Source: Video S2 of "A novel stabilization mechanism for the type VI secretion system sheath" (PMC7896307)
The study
The type VI secretion system (T6SS) is a contractile machine that bacteria use to push toxic proteins into neighbouring cells. A sheath grows from a baseplate across the cell, contracts to fire, and is taken apart. The authors study TagB1, a small (about 30 kDa) protein of unknown function encoded in the K1-T6SS gene cluster of the soil bacterium Pseudomonas putida, and ask what it does.

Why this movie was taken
To see TagB1 in living cells. The strain is a P. putida rpoN mutant, used because it has increased K1-T6SS expression. TagB1 is fused to superfolder GFP (green) and expressed from its native locus. The sheath is not labelled. The grey image of the cells is probably phase contrast (not stated). Single panel, widefield microscopy, one image every 2 s, total 120 s, played at 7 frames/s. No clock or scale bar is visible in the frames supplied.

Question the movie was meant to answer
How is TagB1-sfGFP distributed within the cells, and does its position or brightness change over time?

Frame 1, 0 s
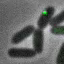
Each rod is a *Pseudomonas putida* cell able to build the K1-T6SS, a contractile weapon anchored in its envelope. In T6SSs studied elsewhere, a membrane complex docks a baseplate, and an Hcp tube capped by a spike grows from it inside a TssB/TssC sheath, often until it reaches the opposite side of the cell. The sheath then contracts within milliseconds, driving the tube and its toxins outward, and ClpV dismantles the spent sheath for reuse. Loss of RpoN raises K1-T6SS expression here, and TagB1-sfGFP comes from its native locus, so the movie asks whether TagB1 spreads through the cytoplasm or gathers at particular sites, and for how long.

At the start, TagB1 differs sharply between cells. One cell concentrates it in a single bright focus against its lateral envelope, off the pole, with little signal elsewhere in that cell. A neighbour carries it diffusely through its cytoplasm, while the other cells have little or none detectable. The focus probably marks many copies recruited to one envelope site, perhaps either end of a T6SS apparatus. With the sheath unlabelled, one frame cannot separate this from an inert aggregate, nor show whether any apparatus is assembling, waiting or firing.

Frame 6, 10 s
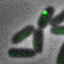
TagB1 stays gathered at the same lateral site for the whole 10 s, with no loss of brightness, movement or lengthening of the focus. A free protein of this size (about 57 kDa with sfGFP) would normally cross a bacterium in under a second or so, so these molecules are probably held there, or replaced as fast as they leave. An anchored T6SS component would behave this way, but so would an aggregate.

A faint diffuse TagB1 signal also becomes visible in most of the other cells and in the body of the focus-bearing cell. It emerges almost together across separate cells within seconds, too fast for new sfGFP to be made and mature, so it is more likely video encoding revealing weak signal than a rise in TagB1. Nor does it suggest release from the focus, which does not dim. Most cells therefore probably held a low cytoplasmic pool from the start.

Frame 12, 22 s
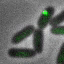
TagB1 keeps its single lateral cluster, now for 22 s, without moving or fading; the core is too bright on the recording to show whether it still gains slowly. The sister recording of labelled K1 sheaths in the same *rpoN* background gives a yardstick: there one sheath takes about 40 to 50 s to grow across the cell's width, and its tip covers roughly half of that width in 20 s. A protein coating such a sheath or riding its growing end should therefore have drawn out into a line or moved inward by now. TagB1 does neither, which makes those roles less likely here, at least if a sheath is growing across this field of view. It fits a protein held at a fixed place, either the baseplate or the envelope site where an extended sheath's far end is held; in other species TagA holds that far end in place. An immobile aggregate still fits too.

The other cells keep their diffuse TagB1 and form no lasting focus. Its patchy fluctuation is no larger than frame-to-frame noise, so nothing suggests that TagB1 is moving between the cytoplasmic pool and the cluster.

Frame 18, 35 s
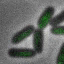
The cell holding the cluster abruptly lets TagB1 go. The cluster persists to 33 s without dimming or moving; by 35 s it is gone and diffuse TagB1 has risen across much of that same cell. No neighbour brightens comparably, so the cluster probably dispersed into its own cytoplasm. Bleaching or drifting out of focus would not raise the diffuse signal, and the rise is too fast for new synthesis, although some export cannot be excluded.

An inert aggregate, which earlier notes left open, is now unlikely. The all-at-once loss suggests that a whole assembly came apart, probably because the T6SS fired, though contraction itself is unseen without a labelled sheath. In other species ClpV takes tens of seconds to dismantle a contracted sheath, so TagB1 probably does not wait for that step. Release on contraction would suit either the baseplate or the sheath's far end, so this event does not settle which end TagB1 occupies.

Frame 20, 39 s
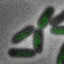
The cell that lost its cluster keeps TagB1 dispersed through its cytoplasm and does not rebuild a focus, at the old site or elsewhere, in the 4 s after release. The freed molecules therefore probably stay soluble without being recaptured at once. A new focus would probably have to wait until another apparatus reaches the stage that recruits TagB1, or until its binding site forms again.

The cell touching its lower pole now gains TagB1: its diffuse signal was low until the release and is about four times higher by 39 s, while the other cells change little. The first cell loses about as much over the same few seconds. The simplest reading is that these two are recently divided or still dividing sisters whose cytoplasms remain joined, so that freed TagB1 spreads from one into the other through a narrow opening. That is a guess, since the grey image does not show whether their septum is closed, and unequal tilt or video encoding could contribute. No focus forms in the second cell, so it gains soluble TagB1 without recruiting it.

In the first cell the signal is stronger toward the half nearer that neighbour. Soluble TagB1 should even out within about a second inside one cell, so this unevenness probably reflects cell tilt or video encoding.

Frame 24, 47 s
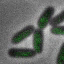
The cell that released its TagB1 still keeps most of it dispersed about 12 s later. TagB1 does not rebind promptly to whatever remains at the old site, which fits release tied to the loss or rearrangement of its binding partner rather than a brief unbinding. In the sister recording of labelled K1 sheaths, a contracted sheath lingers for about a minute before it is gone, so the remains of a fired apparatus would probably still be present here, yet TagB1 does not return to the old site.

At 47 s this cell shows a somewhat brighter patch near its middle, toward the opposite half from the old cluster. It is broad and much weaker than the cluster, so it could be noise or the start of recruitment; only persistence would tell.

The cell touching its lower pole keeps and slightly extends its gain, reaching about five times its level before the release, while the first cell's total falls and then levels off. Together the two cells hold a nearly constant amount, as expected if released TagB1 has spread between sisters that still share cytoplasm, though a closed septum cannot be excluded from the grey image. The other cells keep diffuse TagB1 that only flickers, with no new cluster or release.

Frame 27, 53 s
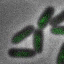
The cell that released its TagB1 now appears to be gathering it again, 12 to 18 s after the release. The patch near its middle weakens at 49 s, returns in nearly the same place at 51 and 53 s and tightens into a small bright focus, still weaker than the original cluster. This persistence makes early recruitment likely. The site lies about a third of a cell length from the old one, so TagB1 is not simply returning to the same place, and a different apparatus is probably recruiting it.

The TagB1 probably comes from an existing soluble pool, since new sfGFP could not be made and mature this fast. The cell touching the lower pole loses over a third of its diffuse signal from 47 to 53 s, while the first cell's total does not fall. If the two still share cytoplasm, the neighbour would be supplying part of the forming focus, though this is not shown directly.

If the focus lasts, TagB1 would collect over several seconds yet leave within one 2 s interval, as expected if a T6SS assembles stepwise and then fires abruptly. A K1 sheath in the sister recording needs about 40 to 50 s to grow across the cell, so an apparatus recruiting TagB1 this soon either began before the first release or takes TagB1 on well before full extension.

Elsewhere TagB1 stays diffuse, and the bottom cell's bright spot at 47 s is gone by 49 s.

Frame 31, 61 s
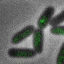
The same cell goes on concentrating TagB1 at one site, confirming that the patch first seen at 47 s was the start of recruitment. The focus stays in nearly the same place from 53 to 61 s and ends compact and brighter against its surroundings. In projection it lies nearer the cell's midline than its side, unlike the first cluster, so it is either on the envelope above or below the plane of view or away from the envelope. Its slight shift is too small to count as travel: the tip of a labelled K1 sheath in the sister recording crosses a good part of the cell in 14 s, and TagB1 does not.

Diffuse TagB1 elsewhere in this cell is a little weaker at 61 s, as expected if the focus draws on the soluble pool. The cell touching its lower pole stays below its 47 s level until it brightens again at 61 s, so the flow between the two, if any, is not steady. Accumulation has now taken about 14 s, against release within 2 s, as expected if TagB1 fills a site on an apparatus being built or held ready. Whether it binds the baseplate or the sheath's far end remains open.

The other cells keep diffuse TagB1 without a lasting focus.

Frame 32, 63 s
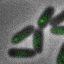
The first cell keeps TagB1 at its new site, with no movement or clear change in brightness since 61 s. The binding site therefore still holds, and nothing suggests another release.

A second cell, the neighbour to its lower left, may now be starting to recruit TagB1. Near the pole farthest from the first cell, a patch with a small brighter spot inside it stands out at 63 s; at 61 s that region was no brighter than its usual flicker. The patch is broad and well below the first cell's focus, and it resembles that cell's patch at 47 s, which later tightened into a focus. The bottom cell's spot at 47 s vanished within 2 s, however, so noise remains possible and only persistence at this site would show recruitment. If it lasts, clustering would not be peculiar to one cell, as expected if each cell builds its own T6SS apparatus independently.

Elsewhere diffuse TagB1 only flickers.

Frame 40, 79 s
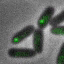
A second cell is now clearly recruiting TagB1, so the patch I could only suspect at 63 s was real. TagB1 collects at one site near the pole farthest from the first cell: the patch becomes compact by about 69 to 71 s, brightens moderately by 73 s, and is strong at 77 and 79 s. Diffuse TagB1 along the rest of that cell falls meanwhile, which suggests capture from its own soluble pool, although other cells fade slightly too.

The first cell keeps its rebuilt focus in place and loads more TagB1, most visibly at 77 to 79 s, more than 30 s after the patch first appeared. In both cells the focus gains brightness without lengthening or travelling, as expected if TagB1 accumulates at a fixed end of an apparatus. The slow filling probably reflects gradual binding or maturation of that site. Neither cell releases TagB1, so whether these foci also end abruptly is untested, and the baseplate and distal end both remain possible.

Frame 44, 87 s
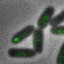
The first cell lets go of its TagB1 cluster a second time, completing a cycle of recruitment, holding and release. The focus is bright and in place at 81 s; by 83 s it has broken up into a broad patch that still favours the old site, with diffuse TagB1 raised across much of the cell, and by 85 s the site no longer stands out. Filling and holding took about 30 to 35 s from the first patch, and release again took only 2 to 4 s. TagB1 is therefore probably reused from one apparatus to the next. Sudden T6SS contraction is still the likeliest trigger, though nothing in view reports the sheath.

The cell touching its lower pole brightens modestly between 83 and 87 s while the first cell's diffuse signal weakens, a smaller repeat of what followed the first release. This fits soluble TagB1 passing between sisters that still share cytoplasm, but the change is close to that cell's flicker.

The second cell keeps its focus through 87 s, so release is set locally rather than by a change shared across the field. Rebinding in the first cell is not visible, and the brighter patch at 87 s is too brief to count as recruitment. Which end of the apparatus TagB1 occupies remains open.

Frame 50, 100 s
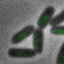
The second cell now releases its TagB1 as abruptly as the first, which settles what was untested at 79 s: the abrupt ending is not peculiar to one cell. Its focus stays bright and in place near the pole through 98 s; by 100 s it is gone and diffuse TagB1 has risen along that cell, while neighbours do not brighten comparably. TagB1 therefore probably returns to the cell's own soluble pool.

The focus held steady until about 89 s, then gained modestly at 92 to 94 s and kept that level for a few seconds before release. Release therefore does not follow at once when loading slows, and the site probably waits, ready, until something triggers contraction. The first cell's second focus likewise gained in its last few seconds, at 77 to 81 s; two cases cannot show that a last gain is part of the sequence. From first patch to release took about 35 to 37 s, close to the first cell's 30 to 35 s, but two cycles cannot establish a fixed lifetime.

The first cell keeps TagB1 dispersed about 17 s after its second release. A broad brighter area near its middle recurs but has not tightened into a focus, so a third round of recruitment is not yet shown.

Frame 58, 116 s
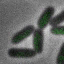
Every cell in view now keeps its TagB1 in the soluble pool, with no lasting focus anywhere. The broad brighter area in the first cell at 100 to 102 s fades by 106 s instead of tightening, so it did not become a third round of recruitment. As it fades, the cell touching the lower pole brightens and the two then even out, again as if they share one soluble pool; no release accompanies this swing, so it is not a reliable sign of T6SS activity. The second cell likewise keeps TagB1 spread along its length for 16 s after release, with nothing rebuilt at its old polar site.

The first cell has now gone about 33 s without recapturing TagB1, whereas its first patch returned about 12 s after the earlier release. The pause between rounds is therefore variable. Diffuse TagB1 remains available throughout, so recruitment is probably limited by when a suitable T6SS site forms, rather than by a lack of TagB1. Some bleaching could weaken a new focus, since the brightest diffuse cell has also faded by about a fifth, but the persistent signal suggests that a strong one would still show. This quiet interval cannot tell whether TagB1 binds the baseplate or the distal end.

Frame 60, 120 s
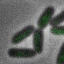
The cells end the movie with TagB1 still soluble and no focus rebuilt. The first cell's signal is again somewhat stronger near its middle at 120 s, but it stays broad and within the usual flicker, so a third round of recruitment is not shown. That cell has now gone about 37 s without a lasting focus, and the second cell about 20 s.

Across the 120 s, two cells captured TagB1 over tens of seconds, each at one nearly fixed place; the first cell's new cluster formed away from the one it began with. All three clusters seen were lost within 2 to 4 s as the diffuse signal rose in the same cell. TagB1 therefore seems to be a reusable, transient partner of a structure that forms stepwise and ends abruptly, most likely a T6SS apparatus that fires. The movie shows release into the cell, not firing. A labelled sheath or baseplate would be needed to show contraction and to place TagB1 at one end.

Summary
In T6SSs studied elsewhere, a sheath grows from an envelope-anchored baseplate, contracts within milliseconds and is dismantled. Here TagB1 alternates between a soluble cytoplasmic pool and one compact cluster per cell. The first cell held a cluster from 0 to 33 s and lost it by 35 s as its diffuse signal rose. It began recruiting TagB1 at a different site at about 47 s, formed a distinct focus by 53 to 61 s, loaded it further at 77 to 81 s, and released it at 83 to 85 s. The neighbour to its lower left began clustering TagB1 near one pole at about 63 s, held a strong focus from 77 to 98 s, and released it by 100 s. No focus had reformed by 120 s. After the first release, the cell touching the first cell's lower pole also gained diffuse TagB1, four- to fivefold by 39 to 47 s.

TagB1 thus gathers over tens of seconds and leaves within 2 to 4 s. It probably joins a T6SS apparatus that assembles stepwise and leaves when the sheath contracts, or just before, though neither step is visible.

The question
The movie answers the question clearly. TagB1 is mostly diffuse, with transient single clusters in two cells (0, 61 and 87 s). Each cluster stays nearly fixed, brightens in place where its formation is seen, then vanishes abruptly into the same cell's cytoplasm (33 to 35, 81 to 85 and 98 to 100 s). At 35 and 120 s every cell lacks a focus. Bleaching does not explain the losses, since new foci form afterwards and diffuse signal rises at each loss. Total TagB1 per cell cannot be measured reliably, because video encoding and possible bleaching affect the weak diffuse signal and the first cluster saturates.

What TagB1 does is answered only partly. In the sister movie of the labelled K1 sheath, one sheath grows across the cell in about 40 to 50 s, stays fully extended for under 10 s, contracts within one 2 s interval and lingers for about a minute. TagB1's abrupt loss matches contraction, not the slow dismantling. Its dwell of 30 s or more suggests that it arrives before full extension, if those cells are comparable. In *P. aeruginosa* the baseplate protein TssK comes and goes over about 140 s (PMC6657622), whereas *V. cholerae* TagA usually leaves the sheath's far end within 2 s before contraction (PMC6745524). TagB1's short dwell and sudden exit look more like the latter. The study's supplement reports that K1 sheaths fail to extend fully without TagB1, and later work calls it a stabilizer protein (PMC9993120). The far end is therefore somewhat favoured, but this movie does not show it.

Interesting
1. The first cell's second cluster forms about a third of a cell length from its first, nearer the opposite pole and nearer the cell's midline in projection (0 versus 61 s). Each round probably uses a different apparatus. I am confident of the shift, less so of the cause; labelled TssB and a membrane-complex protein would test it.

2. The first cell and the cell touching its lower pole rise and fall in opposition. The neighbour gains about as much as the first cell loses from 35 to 41 s, dims as the new focus forms (47 to 59 s), and brightens again more weakly after 83 s and at 106 s; no other pair does this. They may be sisters whose septum is still open, so that one cell's T6SS could draw on both cells' TagB1. Tilt or encoding could contribute, so confidence is moderate; bleaching one cell and watching the other would test it.

3. The two clusters seen from start to finish lasted about 30 to 35 and 35 to 37 s, and the first lasted at least 33 s. Both brightened in the last several seconds before release. A built-in timer or a slow maturation step could explain this, but with three clusters confidence is low. Hundreds of lifetimes, with the sheath labelled as well, would show whether they are narrowly distributed and whether the last gain coincides with full extension.

